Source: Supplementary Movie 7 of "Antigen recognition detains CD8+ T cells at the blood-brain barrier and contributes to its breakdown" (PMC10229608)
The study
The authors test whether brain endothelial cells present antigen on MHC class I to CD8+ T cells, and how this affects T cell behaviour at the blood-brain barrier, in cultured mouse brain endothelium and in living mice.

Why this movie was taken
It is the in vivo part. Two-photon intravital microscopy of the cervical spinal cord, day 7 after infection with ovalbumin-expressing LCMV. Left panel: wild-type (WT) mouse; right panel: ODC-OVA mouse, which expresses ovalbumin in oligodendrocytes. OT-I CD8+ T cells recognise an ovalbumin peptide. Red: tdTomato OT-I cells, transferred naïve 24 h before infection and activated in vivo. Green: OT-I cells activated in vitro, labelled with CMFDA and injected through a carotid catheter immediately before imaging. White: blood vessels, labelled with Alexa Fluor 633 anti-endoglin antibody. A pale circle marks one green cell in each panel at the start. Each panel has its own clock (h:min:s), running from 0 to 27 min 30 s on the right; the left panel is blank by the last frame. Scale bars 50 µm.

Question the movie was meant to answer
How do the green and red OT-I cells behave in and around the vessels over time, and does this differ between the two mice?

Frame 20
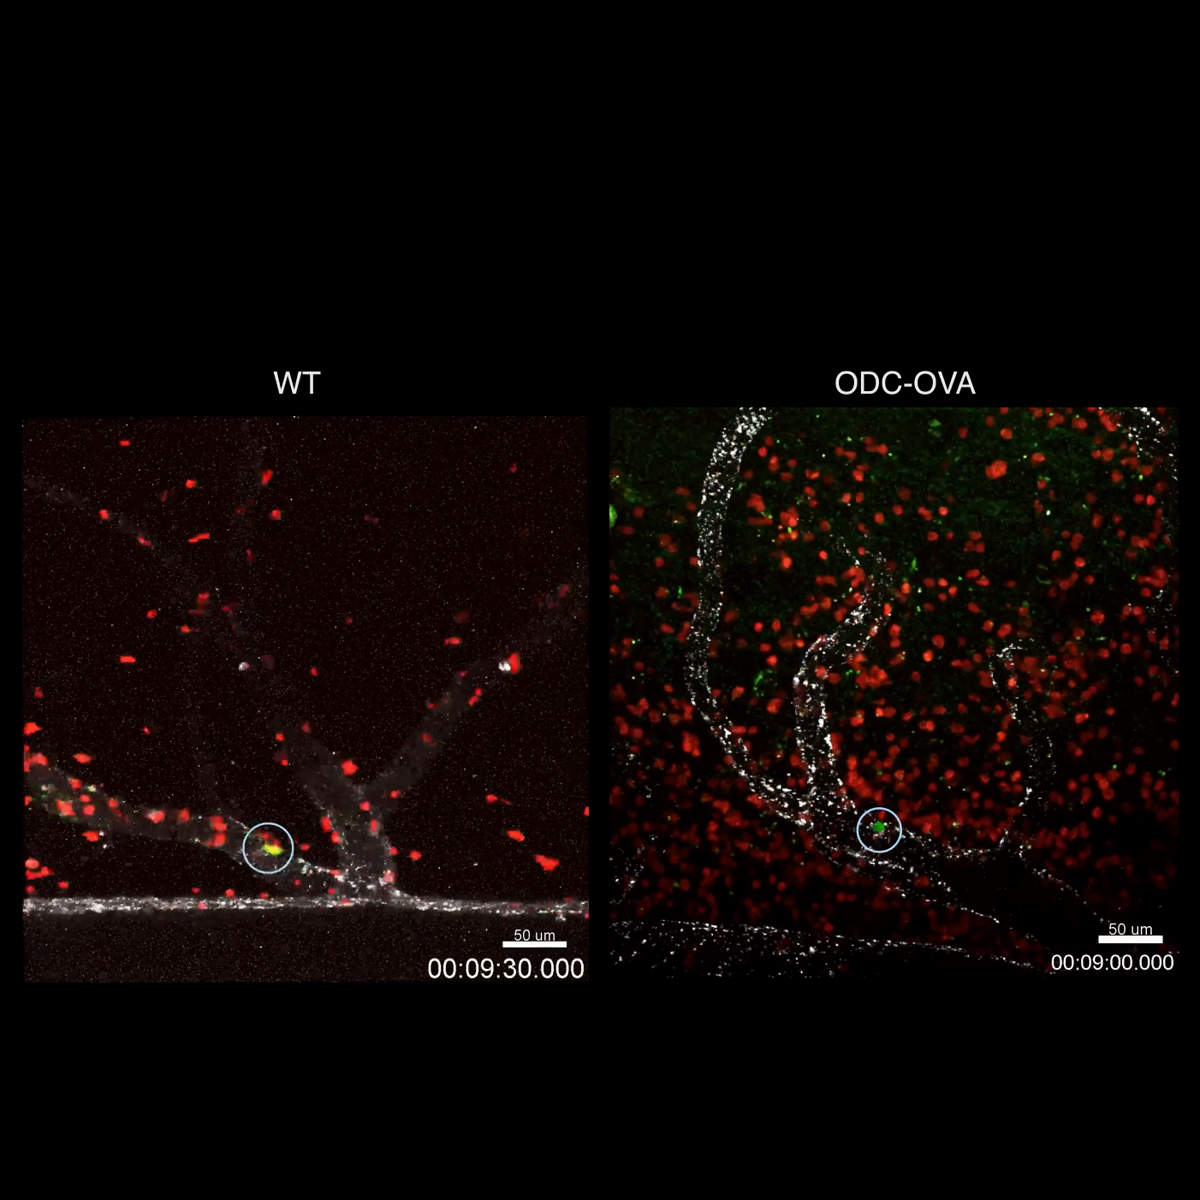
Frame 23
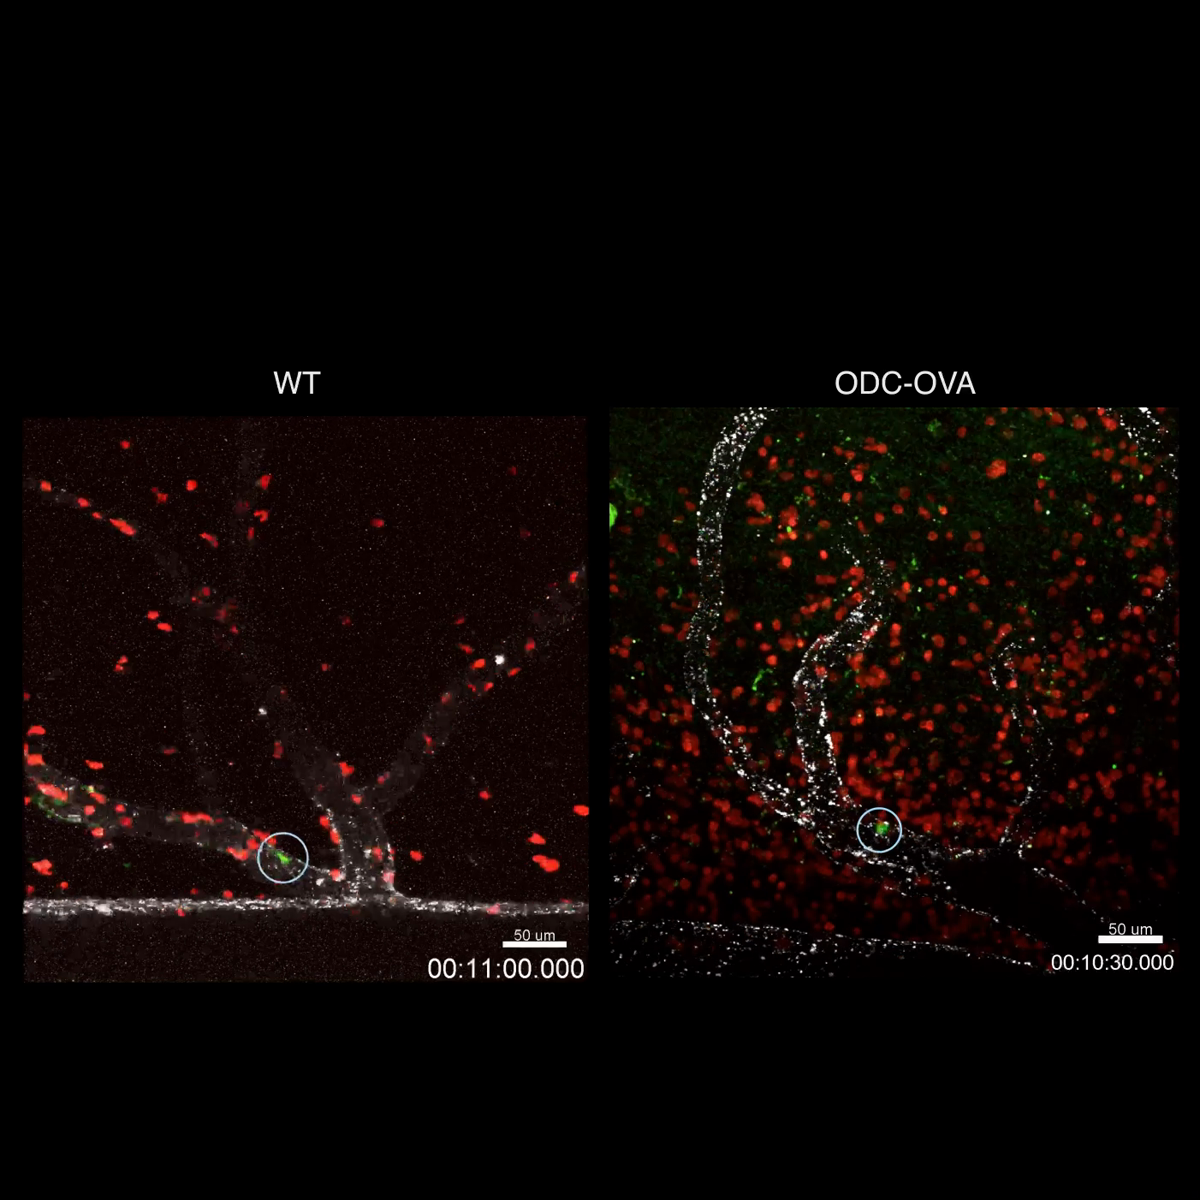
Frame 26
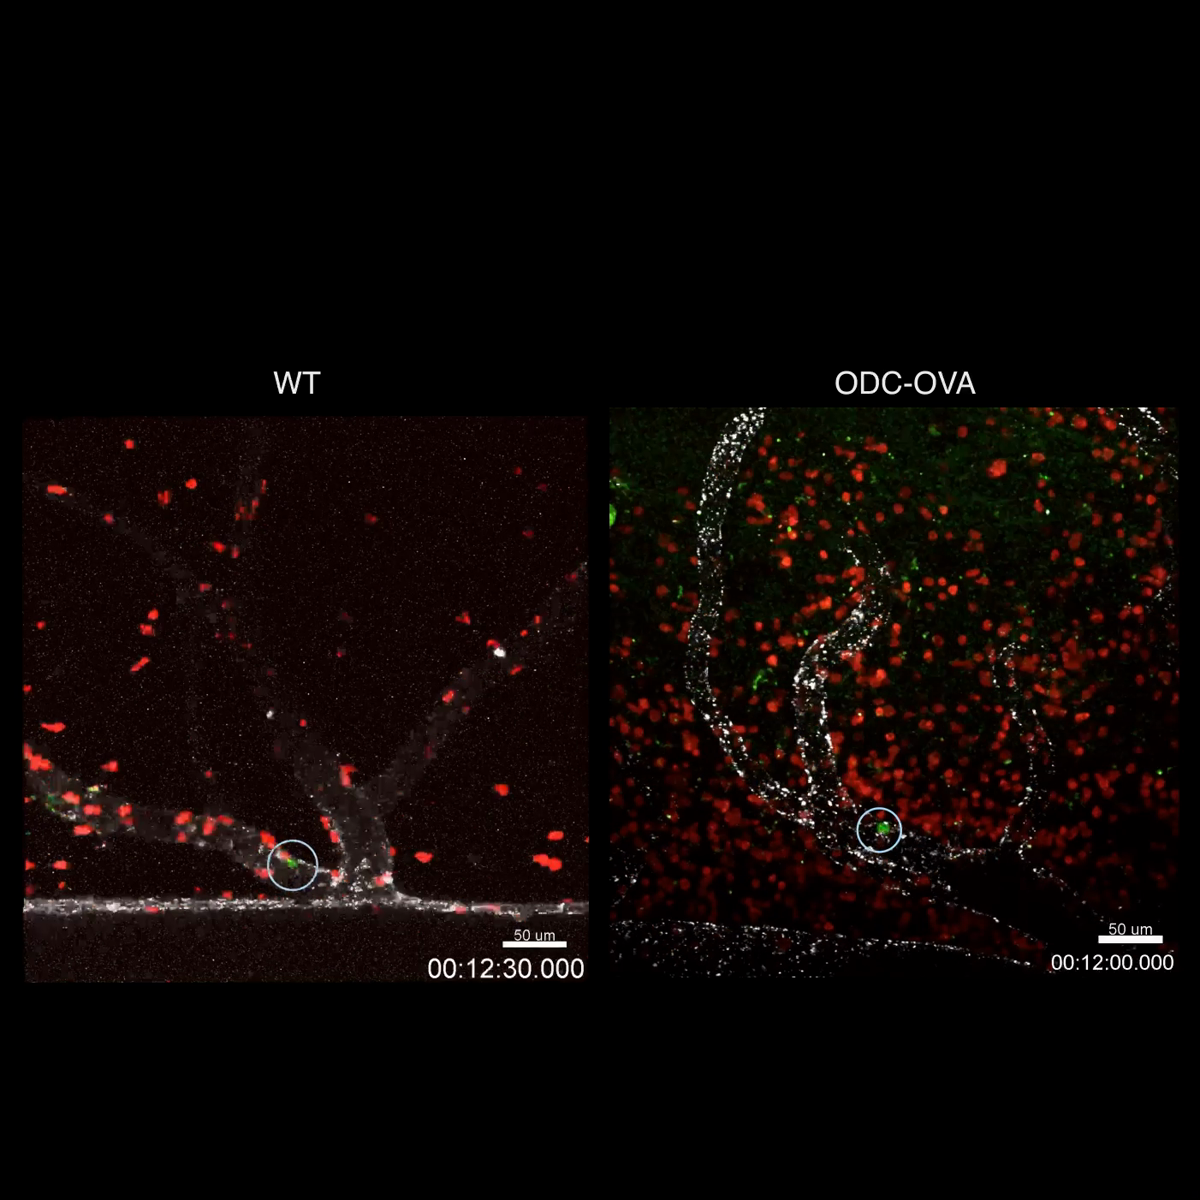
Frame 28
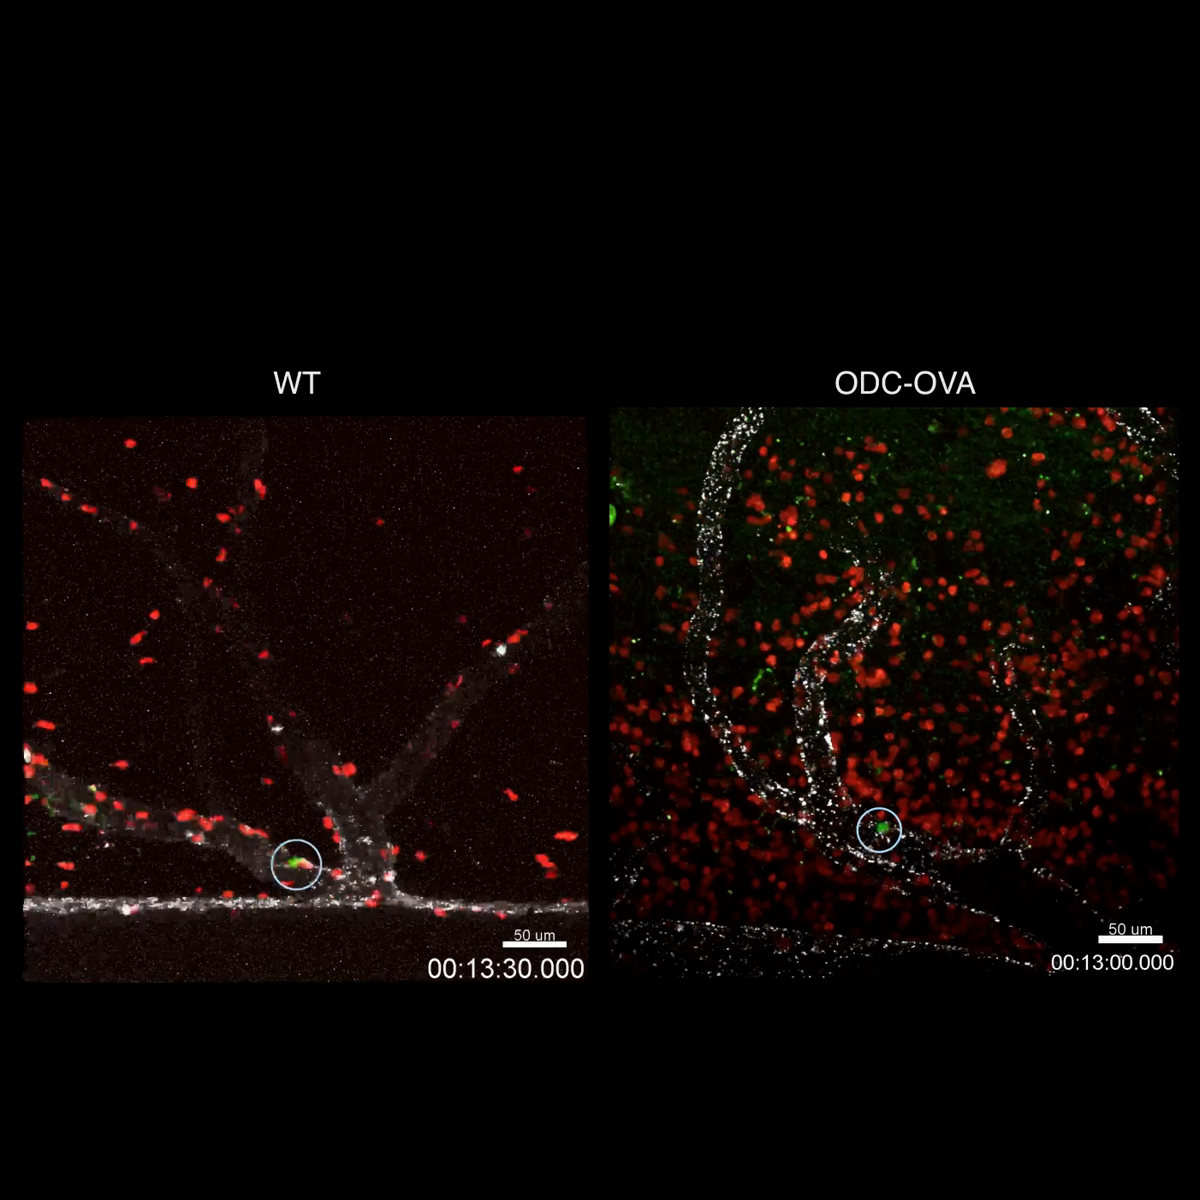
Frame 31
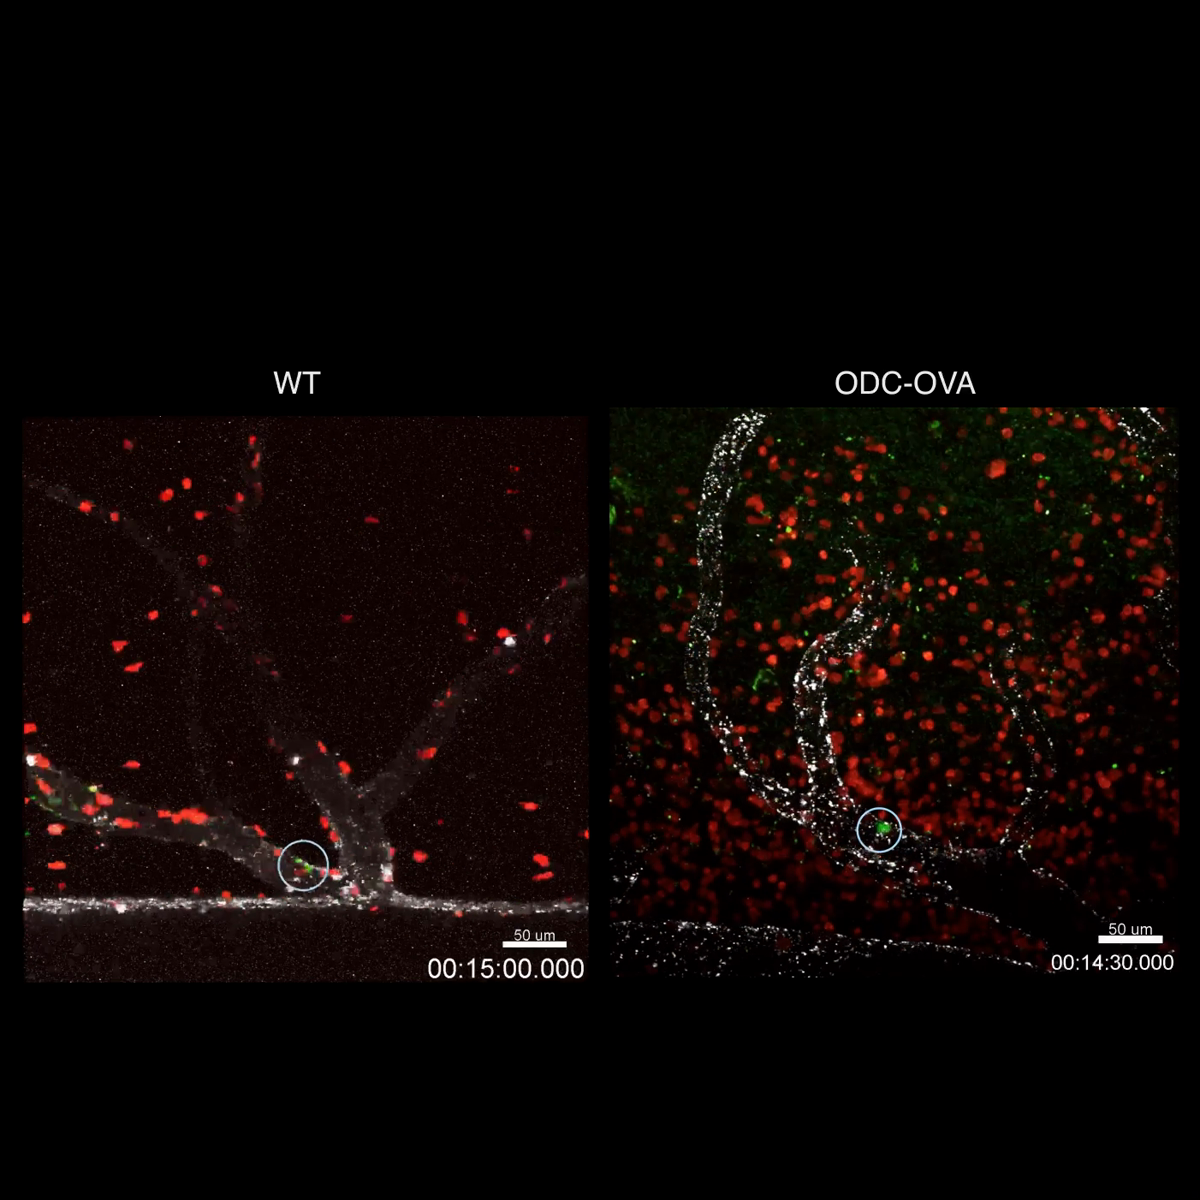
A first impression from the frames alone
A WT tdTomato cell crosses the cord on an almost straight line parallel to the large vessel, as if guided by a tract. Frames: one tdTomato cell outside the endoglin-labelled venule can be followed across most late frames. From about 15 to 28 min it advances about 100 µm (roughly 7-8 µm/min) with hardly any sideways deviation, and a probable earlier part of the track starts near 9-11 min. It crosses the faint side vessel without turning. Several other WT tissue cells, including the pair below the venule and the group at upper left, also stretch along this axis. Knowledge: axon tracts and the large dorsal vein usually run along the cord, and T cells can follow fibres or vessels. Inference: this may be contact guidance by axons or myelin, or crawling along an unlabelled or out-of-focus capillary. The notes treat tissue motility as short shifts and do not report this long directed track. If guidance is real, the arrest of ODC-OVA tissue cells would be a loss of tract-guided surveillance.

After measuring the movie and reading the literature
T cells outside vessels move along the cord
In the one wild-type mouse shown, 16 of 20 tracked red CD8 T cells moving outside the blood vessels travelled along one shared line, parallel to the cord's midline vein, as if following fibres that this movie cannot show.

No channel in this movie shows collagen, axons, myelin or depth, so the cause of what follows is untested, and it comes from one wild-type mouse.

The first reader noticed one red T cell crossing the cord in a straight line. It is real: a single cell followed from frame 14 to 57 over 163 µm at 7.6 µm/min, straying about 2 µm sideways in the last 13 minutes. It passes a faint side vessel without turning.

It is also one of many. After joining broken tracks, 20 tracks outside vessels move more than 20 µm, and 16 lie within 20 degrees of the dorsal vein's axis; two run across it, and 16 other tracks hardly move. Of their two-minute steps, 68% keep to that axis, against 22% for cells in vessels. Wider vessel masks do not change this. Twelve go right and eight left, though only four tracks turn back. Stationary cells barely jitter, in-vessel cells follow oblique vessels, and cells outside vessels in the ODC-OVA panel show no horizontal preference, 7 of 25. Drift, scanning or image correction therefore does not explain it.

Opposite movement on one axis suggests a physical guide. Hidden capillaries are unlikely for most cells: averaged endoglin shows no line on 10 of 11 long paths, though one path is brighter than its flanks, and the measurement does find two faint vessels.

Two guides remain. The reader's axons gain support from Supplementary Fig. 8A, where the same window and stack depth show thin fluorescent fibres running beside the venules and parallel to the dorsal vein; the text says the vector labels some neurons. Pial or subpial collagen is supported by the authors' placing these wild-type cells in the leptomeninges, and by a near-horizontal collagen band in Fig. 8A. Both come from other mice, and I rate them equal. The reader's last step, that ODC-OVA arrest is lost tract guidance, is not supported: those cells hardly move (median 3.8 µm), as antigen arrest would predict.

The paper plots speed only. The nearest study, PMC10511632, measures speed, displacement and directionality in this model, with no cord axis in the text read. T cells following fibres in inflamed brain stem are known. What is new is the shared cord axis of these wild-type cells: a new case of a known kind.

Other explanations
1. Unlabelled or out-of-focus capillaries, about 0.08. Tested on all 11 long paths: endoglin on the path does not exceed both flanks by more than 1 unit in 10/11 (index 4.21 vs 4.09 and 4.23); AGAINST my reading, path 307 does (6.03 vs 4.55 and 4.10). Positive control: the faint side vessel reads 7.9 vs 3.6. A single point 5 px below the index path reads 4.88. A vessel dimmer than these, or no longer stained, would be missed; a lumen dye was not used.
2. Drift, scan direction or Vivo Follow correction: under 0.03. Stationary cells stay put, neighbours move opposite ways, in-vessel cells follow oblique vessels, ODC-OVA shows no x bias.
3. Linking error for the index cell: under 0.02.
4. Chemotaxis or CSF flow: under 0.05; both directions occur, with 7 turn-backs in 4 tracks.
5. Loss of tract-guided surveillance in ODC-OVA (the reader's last step): not supported as stated. ODC-OVA extravascular tracks of 20 or more frames have median maximum displacement 3.8 µm (30/172 over 15 µm), against 32 µm for WT (18/22 over 15 µm, a check, a looser mask that included the faint upper vessel). Antigen-driven arrest is enough; compartment and cord orientation may differ.

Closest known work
NEAREST, PMC10511632 (opened; text only, its figures and movies not viewed): same group, model and window; OT-I cells above and below the pia; plots crawling speed, displacement and directionality (Fig. 10H), slower in neuroinflammation. Left as new: the shared cord axis of 16/20 tracks and its contrast with in-vessel cells; the text read gives no orientation relative to the cord.
PMC3206448 (opened): naive CD4 T cells in EAE brain stem partly follow second-harmonic fibres, which cross neuronal processes at right angles. Same kind (guidance by CNS fibres); differs in cell, site and lack of a common axis.
PMC5387098 (opened): window method; midline dorsal vein, collagen signal confined to leptomeninges; follows T cells in vessels.
PMC10151683 (opened): Th1/Th17 speed, arrest and displacement in the spinal subarachnoid space; no axial bias in passages read.
PMC5131904 (opened): CD8 T cells on brain vessels; no fibre guidance.
PMC5647329, PMC5990596 (not opened, abstracts): T cells guided by vessels or matrix in lung and pancreas.

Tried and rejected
First vessel mask missed the faint upper vessel, so in-vessel tracks counted as outside; corrected by hand-drawn centre lines, wider masks and joined fragments. Withdrawn from my first draft: 'nearly all' and 'shuttle back and forth' (only 4/20 tracks turn back), endoglin tested on one path (now 11), and a two-to-one preference for collagen (Supplementary Fig. 8A speaks for axons). Rejected: drift, scan artefact, spliced cells, flow. ODC-OVA in-vessel movers were too few for a heading test (2). Ten searches found no report of T cell alignment with the cord axis, but they cover only titles and abstracts of open papers.

